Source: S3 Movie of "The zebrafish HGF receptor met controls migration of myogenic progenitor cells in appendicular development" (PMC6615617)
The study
The authors use CRISPR/Cas9 to mutate met, the zebrafish HGF receptor gene, and ask what it does in migratory muscle progenitor cells (MMPs). These cells start in the anteriormost somites and supply muscle to the pectoral fin and some other sites. Living transgenic embryos are filmed to compare wild type with mutants.

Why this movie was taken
It is the wild-type reference for the first half of the time lapse; separate movies cover the later period and the mutant. The embryo carries pax3a:EGFP (green), a marker used to follow MMPs; the label is not stated to be exclusive to them. It was sedated with tricaine and mounted in 1% low-melt agarose. Single panel, probably a lateral view as in the related figure. A z-stack was taken every 45 min, from the 26-somite stage (about 24 hpf) to 48 hpf; 33 frames. No clock or scale bar is printed.

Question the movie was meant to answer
Where do pax3a:EGFP-positive cells go over this period in a normal embryo, and how do their number, shape and grouping change?

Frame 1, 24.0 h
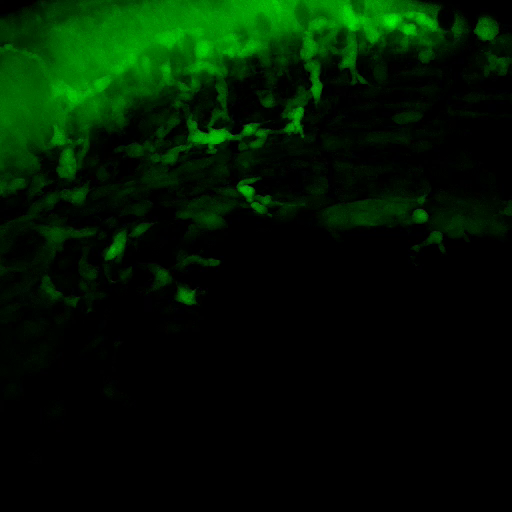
The embryo is setting up its hypaxial muscle supply. Migratory muscle progenitors (MMPs) leave the ventral edge of the anteriormost somites and travel to the pectoral fin bud and other sites. In mouse, chick and zebrafish, HGF made in the limb or fin bud is thought to act on the Met receptor of these cells, promoting their detachment and, at least in amniotes, their motility; the signal is less clearly laid along the route to the zebrafish hypobranchial muscle [PMC6004694]. This wild-type embryo shows the normal course against which met mutants will be judged.

pax3a:EGFP also marks the dorsal neural tube and neural crest, and that dominates now. The neural tube, broadest toward the head, glows as a continuous dorsal band. Branched cells hang from it in chains over the somites, as expected of neural crest or early pigment cells moving ventrally. The myotome is only faintly labelled, with fine lengthwise streaks that are probably muscle fibres. Scattered spindle-shaped and stellate cells lie ventrally behind the head. Some could be MMPs, but crest cells look similar, so position and shape alone cannot decide. Two abutting, weakly labelled masses line the ventral trunk margin, with a smaller one nearer the head; their segmental spacing suggests the ventral edges of successive somites, the likeliest MMP source.

The region over the yolk is almost free of labelled cells, and no compact group marks a fin muscle mass. Coherent groups leaving the ventral somites for the fin would identify MMPs better than brightness.

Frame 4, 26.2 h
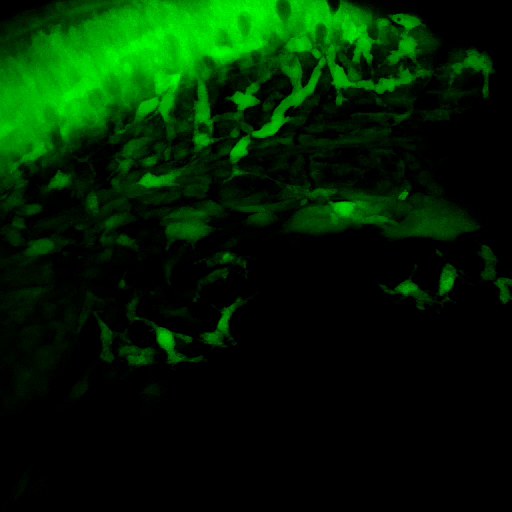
The ventral somites still look like the likeliest source of MMPs. At least three smooth, moderately pax3a:EGFP-positive masses line the ventral trunk margin as a segmental series, roughly one per somite, and persist throughout. The most anterior has sharpened and extends short ventral processes, perhaps the first probing before detachment. No coherent group has visibly left, and the masses shift toward the head at about the same pace as the myotome above them, so that movement is embryo growth or drift rather than migration.

Neural crest is the more mobile population. Cells below the neural tube rearrange at every time point, and a long chain now reaches down over the myotome. Behind the head, stellate cells lie farther ventrally, while solitary branched cells have spread beneath the posterior masses onto the yolk. Their dispersal and branching suggest crest or pigment precursors, though 45 min sampling prevents secure tracking. A brighter elongated cell against one mass is probably crest too.

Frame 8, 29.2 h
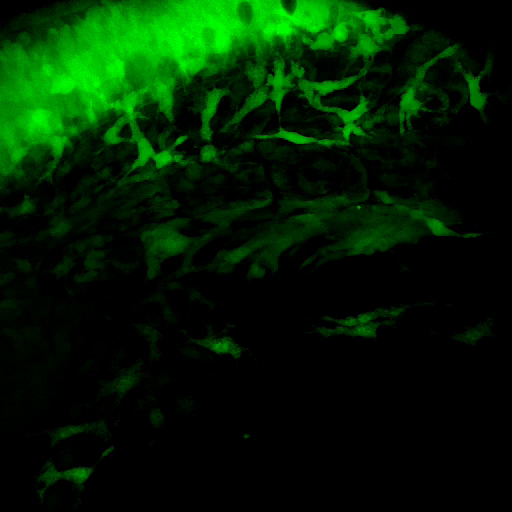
The ventral somite cells have started to behave like MMPs: they are elongating and streaming out ventrally and toward the head, where the fin bud should lie. The middle pax3a:EGFP mass, smooth-edged at 26.2 h, first tapered at its head end, then sent out a forked process by 27.8 h, and is now a fan of strands with distinct cell bodies near their tips. The mass behind it frays only at the end of the interval, while the most anterior one keeps a compact body and a ventral process. The strands still trail back to the somites, so this looks like collective emigration underway rather than completed detachment. HGF–Met signalling probably supports it, but the reporter cannot show that.

Crest-like cells move differently, as loose, branched individuals. Those behind the head spread far ventrally over the yolk. The dorsal chain over the myotome has broken up, and its neighbours reshuffle near the upper myotome, one stretching lengthwise along it.

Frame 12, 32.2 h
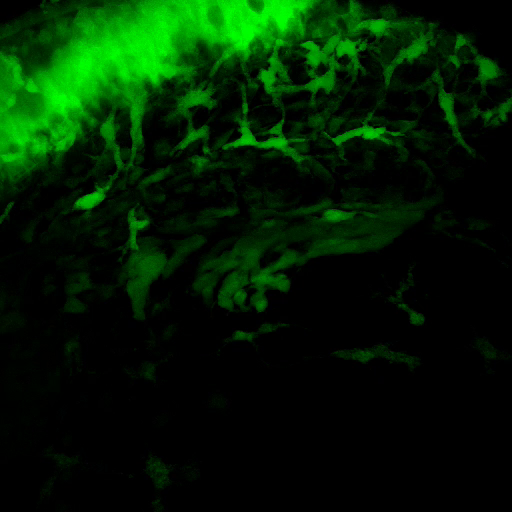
The MMPs of the two posterior masses are converging on a common destination, probably the pectoral fin bud. Their separate fans lengthen into finger-like strands by 30.8 h, then merge at the ventral, head-side front, where a cluster of short, rounded pax3a:EGFP-positive cells has built up by 32.2 h. Behind it the posterior mass has drawn out into a long stream still joined to the somite region, so recruitment from more than one somite seems to continue. Rounding at the front probably means that leading cells are slowing and gathering, though some may be preparing to divide. Arrest at the fin would fit, but the bud itself is unlabelled.

The most anterior mass behaves differently: it stretches ventrally into a tapered wedge and stays apart from the cluster, perhaps supplying another hypaxial muscle.

Crest-like cells remain individual travellers. One descends across the myotome to the anterior mass, while the bright cell on the posterior mass slides headward over it, supporting its separate identity. Others settle along the upper myotome, linked by dorsal processes.

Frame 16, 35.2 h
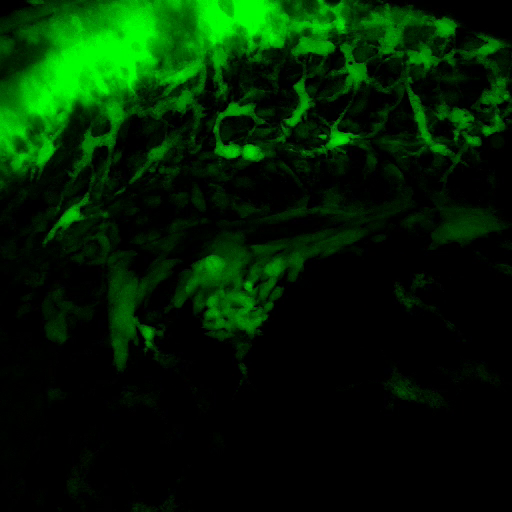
The MMPs are consolidating into a cohesive population at what is probably the pectoral fin bud. The loose rounded cells at the front become more numerous and pack together by 33.8 h, then form a broad cluster of many small, closely apposed cells by 35.2 h. Meanwhile the stream feeding it narrows toward the tail, so arriving cells probably account for much of the growth. Proliferation may add to it, but I cannot follow divisions within the cluster. Another smooth labelled mass has come into view behind the stream, with no sign yet of contributing cells.

The most anterior wedge lengthens ventrally into a parallel-sided band without fraying, supporting a separate, more cohesive migration route.

Crest-like cells stay independent: one crosses the anterior band in about three hours and emerges on its tailward side. On the upper myotome, an elongated cell at 34.5 h is replaced by two adjoining rounded cells at 35.2 h, probably a division.

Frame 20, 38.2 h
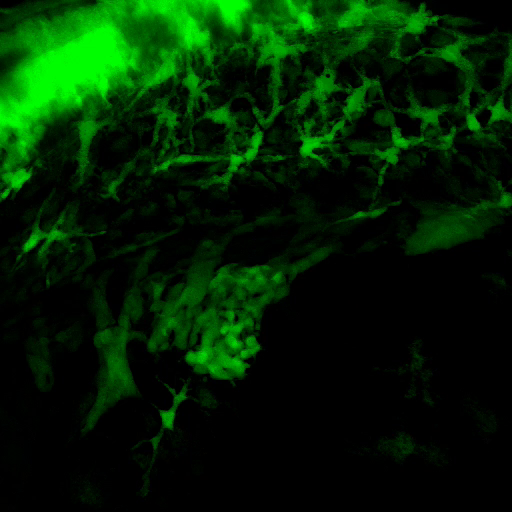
The MMPs are now drawing in behind their front. The cluster at the presumed fin bud becomes longer and denser, with the most strongly pax3a:EGFP-positive rounded cells at its ventral tip by 36.8 h. The stream behind thins to a narrow stalk by 38.2 h, so somite supply is probably tapering off. On the head side, elongated cells remain as dimmer dorsoventral strands, perhaps later arrivals or a separate subgroup. The myotome above keeps sliding headward but hardly moves ventrally, so most of the cluster's descent is not general drift; growth of the bud may still carry it. The rearmost mass stays smooth and still contributes no visible cells.

The anterior band no longer keeps its parallel shape: from 37.5 h its ventral end flares and extends a headward process, while two thin strands trail dorsally, suggesting advance as a connected group.

The crest-like cell that crossed it travels ventrally alone, extending long processes. Another descends behind the head to join a neighbour by 38.2 h. The rounded pair on the upper myotome flattens lengthwise by 36.0 h, fitting daughters respreading after division.

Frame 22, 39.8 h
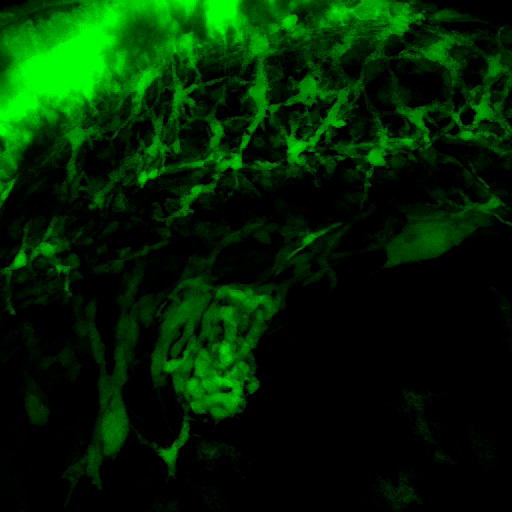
The fin-bound MMPs are separating from their somite source. The stalk that still joined the cluster to the posterior somites at 39.0 h has given way by 39.8 h to faint, branched strands, leaving a rounded rear edge. Supply from that side has probably nearly ended, though thin strands persist dorsally on the head side.

Within the cluster, many rounded cells now appear elongated and interwoven, while the dimmer head-side cells lengthen into curved, aligned strands beside it. This suggests rearrangement after arrival, perhaps the start of fin muscle patterning, but pax3a:EGFP does not report differentiation.

The anterior group keeps advancing ventrally, faster than the cluster. Its flared sheet narrows into a bulbous body with forked leading processes, while its two dorsal strands stretch behind.

The crest-like cell over the yolk also descends, with a process reaching the cluster's tip. Another spindle-shaped cell slides headward along the vacated stalk region. The rearmost mass sheds no cells but is starting to move: its ventral, head-side corner draws out to a point with a fine process and begins to advance ahead of the myotome.

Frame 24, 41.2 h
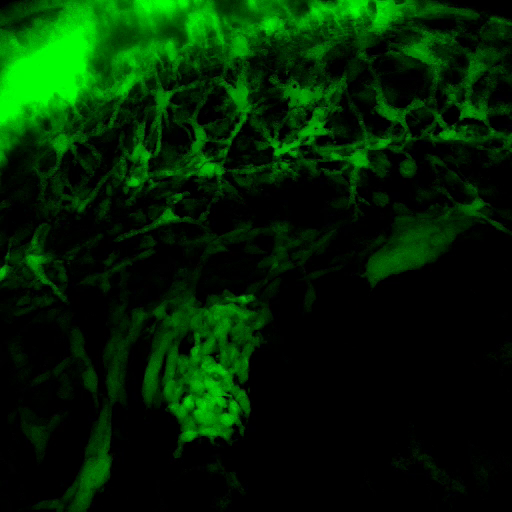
The MMPs at the presumed fin bud are reorganising inside a cluster that otherwise keeps its shape. By 41.2 h the cells look smaller and more angular. The cluster descends more than it lengthens, so it is probably being carried by the growing fin as well as rearranging. Behind it only faint strands remain, with one somite-derived cell hanging loose from them. The head-side cells stay as parallel bands with blunt ventral ends, supporting a separate subgroup.

The crest-like cell over the yolk is reaching the cluster. At 40.5 h its process touches the ventral rim; at 41.2 h its free body is gone, and a flattened bright cell with a trailing process lies on the head-side end of that rim. It is probably the same cell, so the pointed processes along the rim need not all belong to MMPs.

The anterior group still advances faster. Its bulbous body stretches into a spindle, its leading end turns headward and reaches the edge of view, and its dorsal strands thin where they meet the body. The rearmost mass also lengthens ventrally and headward, still as one body.

The spindle-shaped cell behind the cluster reaches toward it at 40.5 h and is probably the thin bright cell on its dorsal edge at 41.2 h. Crest-like cells over the myotome largely hold position, reshaping their processes.

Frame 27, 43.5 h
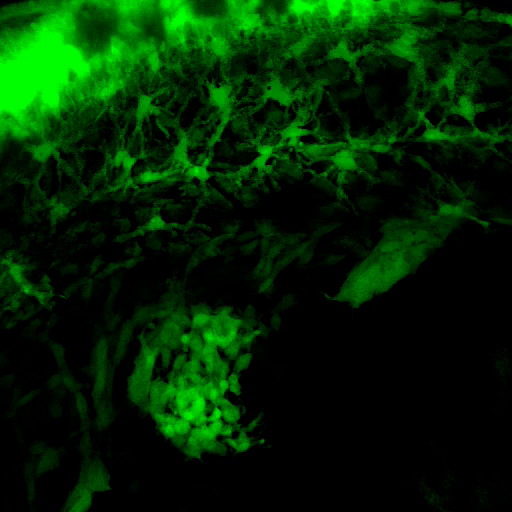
The MMPs at the presumed fin bud are spreading modestly into a broader sheet. The cluster widens toward the head by 42.8 h, and by 43.5 h dark gaps set off many of its rounded and short spindle-shaped cells. The nearest head-side band now lies against it, so my "separate subgroup" reading weakens for that band, and its joining accounts for some of the width. Spreading within the growing fin is the likeliest other cause, though growth could also tilt the bud, and division cannot be scored. From 42.8 h, long branched processes reach tailward from the cluster's ventral, tailward corner. They probably belong to the crest-like cell that reached the ventral rim at 41.2 h and has moved along it, rather than to spreading MMPs.

The rearmost mass now extends faster. It lengthens ventrally and headward by roughly a fifth, beyond the general drift, with fine processes at its tip, and no cells detach. Its position behind the fin suits the precursor of the posterior hypaxial muscle, which covers the ventrolateral anterior trunk in teleosts [PMC8505881].

The anterior group continues ventrally, its front now out of view. Over the posterior myotome, a crest-like cell's long, club-ended process at 42.0 h shortens at 42.8 h and is gone by 43.5 h.

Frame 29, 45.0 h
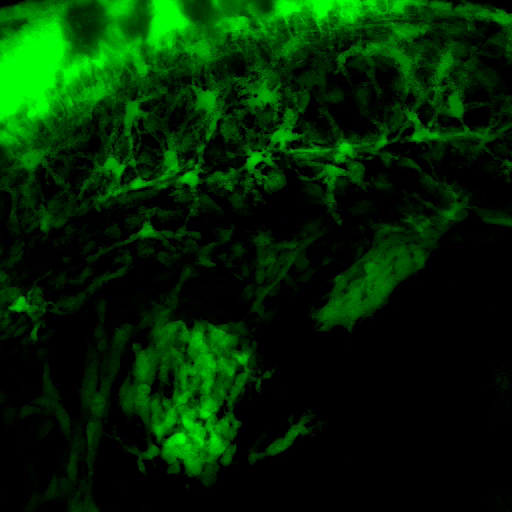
The presumed fin MMPs stay together while a few branched cells part company with them. At the ventral, tailward corner, one cell draws out away from the cluster by 44.2 h and lies fully separate over the yolk at 45.0 h, with forked processes leading tailward and a tapered rear. It is probably the crest-like cell that reached the head-side end of the ventral rim at 41.2 h, having crossed the tip of the mass in about four hours without joining it. Another branched cell emerges on the head side, and a small ragged one protrudes from the tailward edge, perhaps the spindle-shaped cell that came down the vacated stalk. Their shape suggests crest or pigment precursors passing over or under the bud, although straying MMPs remain possible.

The remaining MMPs become more elongated and dorsoventrally interwoven, with rounded cells persisting at the ventral tip. The adjacent head-side band now blends into the cluster, probably as the muscle mass organises.

The presumed posterior hypaxial precursor advances beyond the general drift as one body, its leading edge broadening into several fine points. Its lengthwise streaks may be aligned, elongating cells.

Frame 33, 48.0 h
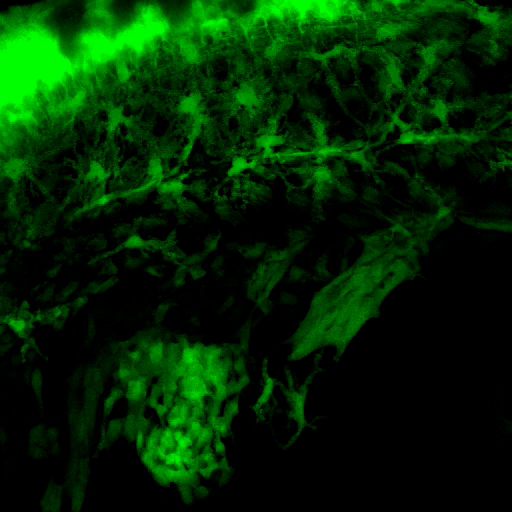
The MMPs at the presumed fin bud hold together as one muscle mass while its interior reorganises. From 45.8 h the ventral lobe resolves into small rounded and short cells with gaps between them, and the dorsal, head-side part becomes broader and dimmer. The labelled area hardly changes, so this is rearrangement rather than further expansion, though a change in bud tilt could contribute. The head-side link to the somites thins to isolated cells. On the tail side a patch of aligned spindle cells stays beneath the somites, and from 46.5 h a slender strand drops from it toward the cluster's dorsal corner. It could bring a few late arrivals or be a separate body-wall strip, since no cell is seen to cross into the cluster.

The presumed posterior hypaxial precursor extends beyond the general drift without shedding cells. Its lengthwise streaks sharpen and its front becomes a concave edge between pointed corners, fitting collective advance of aligned cells.

The ragged cell on the cluster's tailward edge separates by 45.8 h. It and its earlier neighbour repeatedly remodel long processes, and the neighbour shifts dorsally against the drift, favouring crest or pigment precursors over straying MMPs.

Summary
Pax3a:EGFP-positive MMPs leave the ventral edge of the anterior somites and travel ventrally to build muscle elsewhere. HGF–Met signalling is known to promote such emigration to limbs and fins, but this reporter does not show it. At 24–26 h the sources are smooth, segmental masses. By 29 h two of them fray into ventral strands, which converge by 32 h on the presumed pectoral fin bud. Rounded cells pack into a cluster by 35 h, and the stream behind thins to a stalk by 38 h and faint strands by 39.8 h. The cluster keeps enlarging until about 43.5 h, taking in a neighbouring head-side band, then holds a nearly constant area to 48 h while its cells rearrange within one mass.

Two other groups move more cohesively. An anterior wedge lengthens from 32 h into a connected group whose front leaves view by about 42 h. A rear mass keeps pace with the myotome until about 38 h, begins to extend by 39–40 h and speeds up from about 42 h, always as one body; it is probably the posterior hypaxial muscle precursor. Branched crest-like cells move individually throughout, and one probably crosses the tip of the fin mass between 41 and 45 h without joining it.

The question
The movie answers this partly. It shows the route and grouping clearly: somite masses (24.0 h), converging strands (32.2 h), a compact cluster with a thin stalk (38.2 h), and a mass largely separated from the somites (43.5 and 48.0 h). Shape changes from smooth mass to strands, rounded cells, then mixed rounded and short elongated cells. Cell number in the cluster appears to rise between 32 and 38 h, but overlap prevents counting, and 45 min sampling cannot separate arrival from division. The further enlargement to 43.5 h comes after the tail-side stream has thinned, so division, cell spreading or head-side joining must contribute. Fin identity rests on position and known anatomy, and crest-like cells share the label. Drift is mainly headward, so it inflates headward movement much more than ventral descent. Met's role needs the mutant comparison.

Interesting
1. Neighbouring hypaxial precursors differ in cohesion and timing: fin cells disperse into strands from about 28 h, while the rear mass advances intact from about 39 h. Adhesion may differ by axial level. A simple difference in need for Met looks less likely: in the companion met mutant movie the fin group forms a clump with few strands, and what looks like the same rear mass stays a rounded dome to 48 h. I am confident of the difference, not the cause. Single-somite photoconversion, cadherin imaging and timed Met inhibition would test it.

2. The fin mass appears regionalised for a time: brighter rounded cells lie at its ventral tip, dimmer or elongated cells dorsally and headward. The tip is about one and a half times as bright as the dorsal part at 37.5–41 h, but the contrast nearly fades by 48 h. The tip may retain progenitors while others begin differentiating, or may simply be thicker or nearer the surface. Confidence is low, because depth and reporter persistence also affect brightness. Myogenin, myosin and EdU labelling would test it.

3. Crest-like cells and their processes form an increasingly continuous lengthwise line over the myotome (43.5–48 h), perhaps pigment precursors or nerve-associated glia settling along the horizontal myoseptum or lateral line. The alignment is fairly clear, the identity uncertain. Pigment, glial and axon reporters would distinguish these.

